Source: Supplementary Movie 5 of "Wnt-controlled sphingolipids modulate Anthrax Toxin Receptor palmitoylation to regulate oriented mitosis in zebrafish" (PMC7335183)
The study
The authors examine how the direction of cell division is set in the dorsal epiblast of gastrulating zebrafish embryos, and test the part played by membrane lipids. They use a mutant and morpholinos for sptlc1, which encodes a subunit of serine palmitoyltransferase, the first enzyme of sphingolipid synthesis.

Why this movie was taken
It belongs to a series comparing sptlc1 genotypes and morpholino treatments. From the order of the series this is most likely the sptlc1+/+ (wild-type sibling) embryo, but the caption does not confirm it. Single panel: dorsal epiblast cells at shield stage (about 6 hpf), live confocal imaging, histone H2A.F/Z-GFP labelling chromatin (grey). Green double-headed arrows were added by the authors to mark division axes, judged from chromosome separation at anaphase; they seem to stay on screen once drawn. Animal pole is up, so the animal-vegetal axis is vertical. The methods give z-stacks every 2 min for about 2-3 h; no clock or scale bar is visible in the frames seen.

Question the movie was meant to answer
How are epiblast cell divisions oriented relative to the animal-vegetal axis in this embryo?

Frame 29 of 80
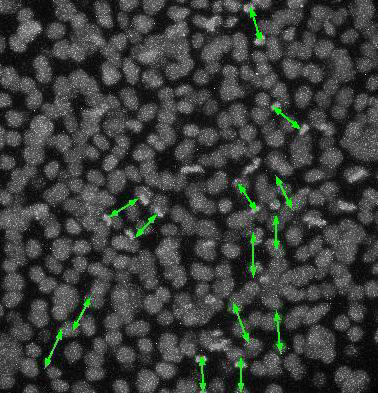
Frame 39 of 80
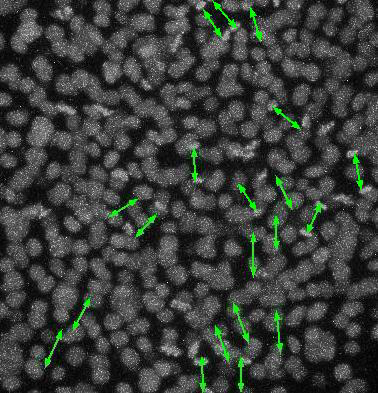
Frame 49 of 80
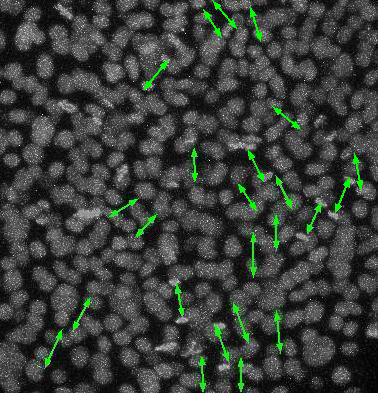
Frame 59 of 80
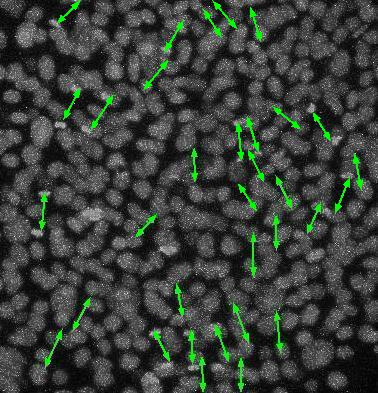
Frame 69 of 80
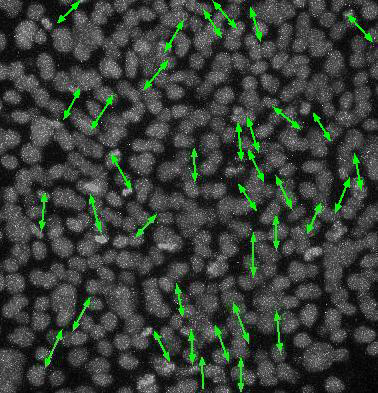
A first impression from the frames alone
Division axes fan inward toward the animal pole instead of being uniformly vertical. Seen: in the animal region, cells on one side tilt one way and cells on the other side tilt the opposite way, so the axes converge toward the animal side, with the largest tilts at the two animal corners. Known: meridians converge at the pole of a curved embryo, and both flow and polarity fields follow embryo geometry. Inference: cells scored as misaligned against a straight vertical may be well aligned with a local meridian, or with a radially arranged stretch or polarity field. This would change how wild-type scatter is compared with sptlc1-deficient embryos.

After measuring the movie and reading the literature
In one embryo, division axes fan inward
In one zebrafish gastrula recording, 33 of 40 marked divisions lean inward toward the midline at their animal end, most strongly near the animal side, but the pattern was absent in one other aligned embryo and only weakly hinted at in another, and its cause could not be tested.

What could not be done comes first. The proposed cause needs the embryo's surface, its pole and the local strain at each dividing cell, and it needs other embryos showing the same pattern. Z-stacks, pixel size and pole position are not available. Neither of two independent aligned embryos shows a clear fan. The cause therefore remains untested.

The pattern itself is real in this recording. Of 40 marked divisions, 33 lean inward at their animal end. In the animal third 11 of 11 do, averaging +35 degrees on the left and -36 on the right (p=0.002). The middle third alone shows no significant effect (p=0.63). The separating chromatin, read one frame before the arrow was drawn, leans inward in 10 of 11 animal-third divisions, so the arrows did not create it. Letting all axes point to one spot beyond the animal edge predicts left-out divisions better than a vertical (0.72 against 0.62), though the spot is poorly fixed.

Unmarked nuclei are weakly elongated across the direction of this fan, and flow-derived extension axes tilt to the same sides. This first looked like evidence that cells read a local axis. A stricter test weakens that: when divisions are shuffled only within each side, local nuclear orientation adds nothing (p=0.16), and it predicts division direction worse than plain vertical (0.41 against 0.62). Animal-third strain is unstable in time. Shared geometry is the simplest remaining account, but the arithmetic only shows that it is possible, with an assumed radius.

Movie 6 has 21 of 39 inward and no fan. Movie 10 has 18 of 21 on the left but only 6 of 13 on the right, mostly a common tilt. Movie 7, presumed mutant, is near random. Movie 11 could not be measured because arrow detection failed. Movie 8 appeared to repeat the fan but is the same recording as Movie 5, shifted and re-annotated, carrying the paper's control-morpholino colour instead of its wild-type colour. Without captions this may be a file mix-up; the two must not be counted as separate embryos.

The paper measures angles against the image y-axis and pools them. Figures 2, 4, 7 and Supplementary Figure 6 show polar graphs and example fields, with no position. The nearest opened work describes mirror-symmetric strain and mediolateral cell elongation somewhat later in gastrulation. What is left as new is a position-dependent tilt in one embryo. Correcting it would reduce strongly tilted divisions from 12 to 7 of 40, in-sample, and would not remove the contrast with the one presumed mutant movie measured.

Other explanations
1. Local stretch, flow or polarity field beyond geometry (20%). For: flow and nuclei tilt to the same sides. Against: within-side test p=0.16; top-third strain weak and unstable.
2. A feature of this embryo or its mounting, not general (15%; overlaps the others). For: absent in Movie 6. Against: nothing measured excludes it.
3. Projection or off-centre crop artefact (7%). For: nuclear fan is present at all heights, vegetal corners are dark. Against: radial foreshortening should turn axes tangentially to the summit of view, and be small over this field if pixels are near 0.45 um; pixel size is unknown.
4. Chance (under 3%): p=0.0013 whole field, p=0.002 animal third, with only 11 cells there.
5. Arrow-drawing bias (under 3%): 10 of 11 animal-third pairs agree in sign without arrows.
Geometry arithmetic: an apex 300 px from field centre would put the field about 120-220 um of arc from the pole for an assumed radius of 350 um and pixels of 0.42-0.83 um. Plausible, not a test.

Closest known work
Nearest opened: PMC7335183 (source): population alignment with A/V; position not considered. PMC8481280 (opened, passages): bilaterally symmetric mediolateral compaction and AP expansion on a spherical mesh, from about 8 hpf; strain, not division axes. PMC7250581 (opened, passages): neuroectoderm cells elongate mediolaterally at 8.5-10 hpf; no division fan.
Not opened, abstract only: PMC4197447 (division orientation shifts with position on the zebrafish lens sphere), PMC11165716 (stress and planar patterning orient divisions in Drosophila).
Left as new: a position-dependent mirror tilt of 40 epiblast division axes in one shield-stage recording. The older epiblast papers (source refs 3-5, Concha and Adams 1998) could not be read and may already contain it.

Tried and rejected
Movie 8 as a replicate: same recording. Arrow bias: arrow-free pairs agree in 10 of 11 animal-third cells. Annotation noise: SD 3.9 deg. Dependence on top-edge cells: fit holds without them. A general fan: Movie 6 has none. Local nuclear axis as a cell-by-cell guide: within-side p=0.16; also not significant in Movie 6 (p=0.11), Movie 10 (p=0.067) or Movie 7 (p=0.40). Movie 11 arrow detection failed. First nuclear pass without arrow masking replaced by a check. Scale bar unreadable in the crop. Two further decoded folders (other2, other12) that I had not opened were left unused because of the five-movie limit.

